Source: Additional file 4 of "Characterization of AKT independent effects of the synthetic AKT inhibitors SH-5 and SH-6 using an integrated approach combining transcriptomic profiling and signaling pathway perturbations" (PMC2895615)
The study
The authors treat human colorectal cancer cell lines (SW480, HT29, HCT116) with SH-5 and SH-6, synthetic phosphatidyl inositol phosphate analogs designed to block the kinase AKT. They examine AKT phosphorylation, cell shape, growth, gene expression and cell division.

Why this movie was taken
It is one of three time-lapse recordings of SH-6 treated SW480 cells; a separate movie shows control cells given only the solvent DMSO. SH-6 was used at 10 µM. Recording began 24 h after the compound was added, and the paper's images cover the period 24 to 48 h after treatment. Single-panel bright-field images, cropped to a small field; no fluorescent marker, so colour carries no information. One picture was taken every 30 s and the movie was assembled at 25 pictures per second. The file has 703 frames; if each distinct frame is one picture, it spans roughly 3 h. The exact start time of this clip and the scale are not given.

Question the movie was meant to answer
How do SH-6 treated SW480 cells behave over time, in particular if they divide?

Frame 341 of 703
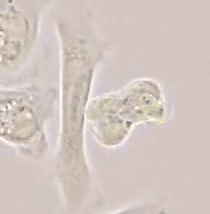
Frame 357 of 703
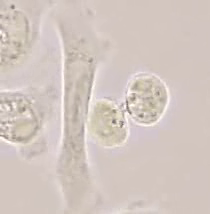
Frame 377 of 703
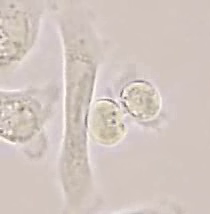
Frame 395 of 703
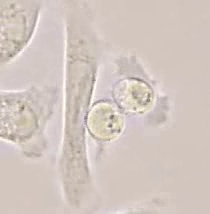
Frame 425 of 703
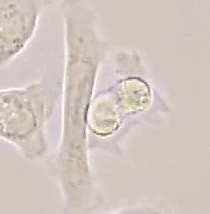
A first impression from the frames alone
A furrow that ingresses almost fully later reopens, and the two halves return to one cell body. Frames: a broad waist (341) narrows to a thin connection between two similar halves (357 to 382). The boundary blurs (422 to 442), the cleft opens (461 to 482), and one body persists from 501 to 703 with no returning notch. Established: in other cells, late furrow regression after good ingression usually reflects a bridge or midbody that is not stably anchored, or chromatin trapped in the bridge, rather than a weak contractile ring. Inference: initiation and constriction work in this SH-6-treated cell and the late stabilising step fails, so a tetraploid binucleate cell is expected. PI3-kinase lipid signalling, AKT substrates or off-target effects of a lipid analog on phosphoinositides at the furrow could all be involved. One selected cell from an unstable cancer line cannot show cause.

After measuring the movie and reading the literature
Nearly divided cancer cell merges back into one
A drug-treated colon cancer cell pinches almost completely in two, stays that way for about 40 minutes, and then the two halves return to a single cell body, which is exactly what the paper published this movie to show.

What could not be tested comes first. There is no membrane, DNA or midbody marker, so shared cytoplasm, two nuclei in this cell, and every cause remain inference.

What is seen. The one SH-6-treated cell that divides in this clip rounds up, elongates and pinches until its halves hang by a thin neck. Its waist falls from 46 px to below detection by frame 349 and stays there to about 430. It then widens from the old neck, to 0.48 of lobe width at 481-489 and 0.84 at 501-531. The notch fills and a single outline spreads and persists. The observation is confirmed. My measure dips again at 581-611, where the eye sees one flat cell; late persistence therefore rests on inspection.

Controls. Run on a control division, the measure gives an open waist before and a gap in 10 of 10 windows over about 3.6 h afterwards; the last windows are weak because the lobes read small. Both control divisions stay separate by eye. Both other SH-6 cells re-merge: file 6 clearly, file 5 clearly by eye but with a noisy measure. That makes 3 of 3 shown SH-6 cells and 0 of 2 control divisions, all chosen by the authors. The rate comes from fixed cells, about 30% binucleate against 6%.

Timing. Figure 6 time stamps match 30 s per file frame. The neck is closed for about 40-45 min here and about 2.7-3 h in the other two. The clip spans nearly 6 h on that clock.

Meaning. Late furrow regression before the bridge is cut is the best reading (about 90%). Two overlapping cells are unlikely because no boundary returns, and cutting followed by fusion is less likely still. That the failure is late fits all three cells. Which late step fails, and whether SH-6 caused it in this cell, is untested. The paper's own data disfavour AKT, and apoptosis was low with SH-6, as in DMSO.

Prior report. The paper states this result and prints this very cell as Figure 6B. Similar regression, half an hour to 2.5 h after onset, is known in human hepatocytes whose membrane leaves the midbody. PKC-epsilon loss gives abscission failure in DLD1 cells, and local PI(4,5)P2 synthesis supports the midbody.

What is left. Only a remark: one of three cells reopens much earlier than the other two. With three chosen cells that is not a finding. The event is real, intended and published, so interest is low.

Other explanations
(a) Two separate daughters overlapping or pressed together: about 7%. For: no membrane marker; file 5 daughters touch for a long time; my measure dips again at 581-611. Against: by eye no notch or line returns over about 200 file frames, and granules spread across the old boundary; control daughters in contact keep a gap (0.00 in 10 of 10 windows). (b) Complete cutting followed by fusion of two cells: about 3%. For: the authors' word 're-fusion'. Against: established knowledge that such fusion is rare; opening starts at the old neck; tether in file 6. (c) Focus or compression artefact: below 1%; lasting, and neighbours unaffected. Causes, all untested in this clip: (d) spontaneous failure in an unstable line, not excluded for one cell, DMSO baseline about 6%; (e) chromatin in the bridge, with no increase in chromosome bridges reported in fixed cells; (f) PKC signalling, proposed by the authors, with binucleation after rottlerin and resveratrol, neither of them specific (general knowledge).

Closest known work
Nearest: PMC2895615 (opened), the same cell, movie and conclusion; nothing is left as new except a remark on timing and wording. PMC11090133 (opened, passages): human hepatocyte organoids regress ingressed furrows half an hour to 2.5 h after onset, with membrane leaving the midbody and loss of RacGAP1, Anillin, SEPT9 and CIT-K; similar behaviour and time range, but a natural programme without the drug. PMC12886786 (opened, passages): loss of PIPKI-gamma impairs septin and anillin deposition at bridge and midbody; a possible lipid mechanism, not SH-6. PMC5192180 (opened, passages): PKC-epsilon inhibition or Aurora B S227A gives abscission failure and binucleate DLD1 cells. PMC4891019 (opened, passages): chrysotile causes cytokinesis regression, one pair re-merging after 7 h. PMC6726632 (not opened, abstract only): PRIP and PI(4,5)P2 at the HeLa furrow.

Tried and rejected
Chroma mask with PCA waist: fails after about 461. Slab-width measure: kept, tested on the control and both other SH-6 movies, with its dropouts and late detection declared. Duration of 3 h from supposed repeats: not supported by the figure clock; the stride of 2 is how frames were decoded. Even-numbered frames are not available, so repeats among them cannot be ruled out directly. Search for two nuclei in this cell: not resolvable with confidence. Search for other reports of SH-5 or SH-6 binucleation: one search returned only the source.

